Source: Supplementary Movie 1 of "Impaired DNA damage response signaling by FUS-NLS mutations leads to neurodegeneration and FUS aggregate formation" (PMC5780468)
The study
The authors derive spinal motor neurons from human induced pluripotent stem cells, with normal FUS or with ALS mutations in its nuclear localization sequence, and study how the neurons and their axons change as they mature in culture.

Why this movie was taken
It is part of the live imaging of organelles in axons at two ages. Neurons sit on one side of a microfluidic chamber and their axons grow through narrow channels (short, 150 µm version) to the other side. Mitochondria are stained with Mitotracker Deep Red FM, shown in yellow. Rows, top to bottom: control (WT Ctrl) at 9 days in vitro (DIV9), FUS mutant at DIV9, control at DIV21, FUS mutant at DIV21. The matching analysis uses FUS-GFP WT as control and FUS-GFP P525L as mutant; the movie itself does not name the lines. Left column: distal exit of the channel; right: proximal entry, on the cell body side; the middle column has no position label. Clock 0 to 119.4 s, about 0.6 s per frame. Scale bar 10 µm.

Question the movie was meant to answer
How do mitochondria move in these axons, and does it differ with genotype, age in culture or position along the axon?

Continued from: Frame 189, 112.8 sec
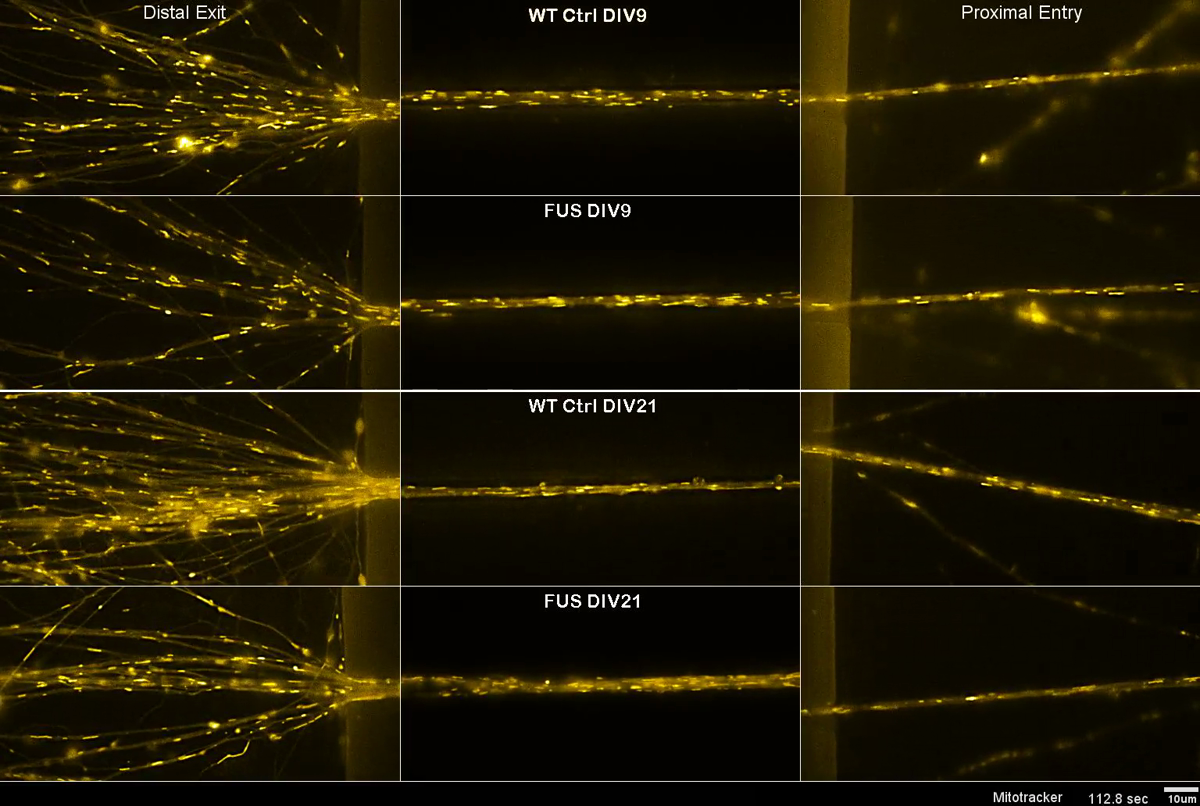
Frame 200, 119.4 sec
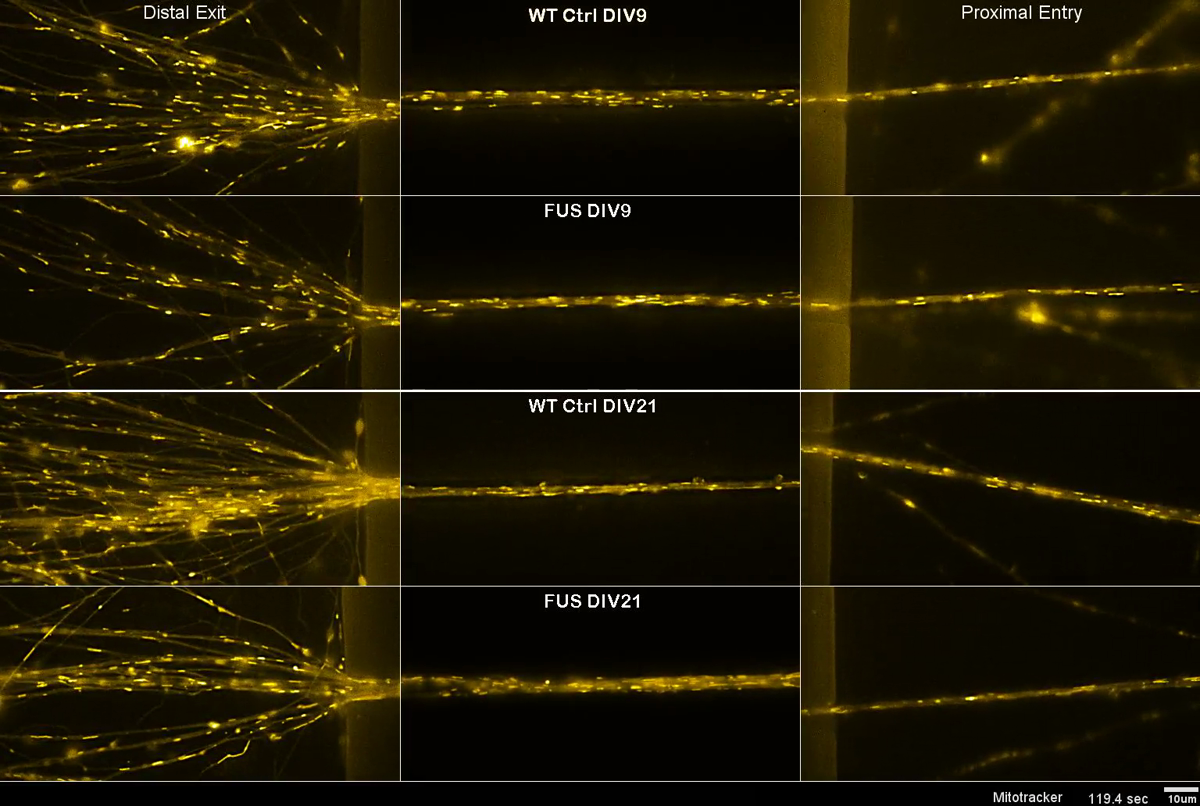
The young control's travelling mitochondrion finishes its run: it goes on distally for about another 8 µm, slows, and nearly stops among docked ones. Since about 74 seconds it has crossed almost 100 µm of axon at 2 µm/s on average, pauses included, which shows that one mitochondrion can be carried the length of the channel in about a minute. In the same culture's proximal entry a cargo runs toward the channel.

The DIV21 mutant's distal fan ends nearly as it began. About 97% of its mitochondria hold their places in this interval, and about 85% of those traced since 16 seconds are still there, against 56% in the DIV21 control fan and less in the young fans. The few visible movements are slow, such as a thin body creeping outward at about 0.1 µm/s. The curved mitochondrion keeps its bends but its inner end has lengthened by about 1 µm, so it is anchored rather than rigid.

The DIV21 control's side-neurite rod and the DIV9 control's bright body make little further progress. Transport thus persists in young mutant axons and nearer the soma in mature ones, and is largely lost at the mature mutant's axon ends in this field.

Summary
These human motor neurons supply their axons with mitochondria by combining anchoring with intermittent transport. In axons generally, kinesins carry mitochondria outward and dynein carries them back, while tethers such as syntaphilin hold others in place. The movie shows position only, so these molecules are inferred.

All four cultures had mitochondria at both ends and mid-channel at 0 s, so distal axons had already been supplied. Over 119.4 s most stayed docked while a minority ran in both directions, often at 1–4 µm/s with pauses. In the DIV9 control one mitochondrion crossed almost 100 µm of channel distally from about 74 s to the end. In the DIV9 mutant, a distal rod ran back toward the channel (12–49 s) and a mitochondrion about 11 µm long slid along the mid-channel edge (around 42 s). In the DIV21 control, a distal mitochondrion ran about 21 µm outward (36–53 s) and a channel one toward the soma (67–84 s). In the DIV21 mutant, mitochondria moved in the proximal bundle and channel, but its distal fan barely changed.

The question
Yes, in these fields: motility depends on genotype and age together, and on position. Over about 90 s, and after allowing for chance overlap, some 84% of distal mitochondria kept their places in the DIV21 mutant, against 58% in the DIV21 control, 54% in the DIV9 control and 40% in the DIV9 mutant. The well-separated edges of the DIV21 fans differed the same way (81–88% against 63–64%), and crowding would make the control look more still, not less. So the young mutant moves distal mitochondria at least as freely as the control, and the mature mutant has largely lost this. Its proximal bundle was as changeable as any, and its channel kept a few runs of about 1 µm/s toward the distal side. The defect is therefore late and distal, not a general loss of motors. Other FUS-ALS motor neurons likewise had normal numbers of moving mitochondria at two weeks and fewer from the third week [PMC5636840]. This movie shows one field per condition and no cause; replicates are needed.

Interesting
First, the bright body on a proximal neurite in the DIV9 control moved about 11.5 µm, at roughly 0.13 µm/s until 75 s and then much more slowly, as it came up to a swelling on that neurite. A retracting or remodelling neurite carrying its mitochondria is possible, as is slow cargo transport. The movement is certain, the cause is not. A membrane label imaged with MitoTracker would distinguish them.

Second, the DIV21 mutant's curved mitochondrion, about 11–13 µm long, kept its bends for two minutes while its ends shifted: the outer end drew in by almost 3 µm by 45 s and the inner end lengthened by about 1 µm after 98 s. It is probably tethered along its middle; focus could account for part of the change at the faint end. Syntaphilin knockdown, with microtubule and actin labels, would test this.

Third, small ring-like bodies sit at the edge of the DIV21 control's mid-channel bundle throughout. They could be axonal swellings, ring-shaped mitochondria or debris; confidence is low. Super-resolution or electron microscopy with outer-membrane and axon markers, across both ages and genotypes, would identify them.

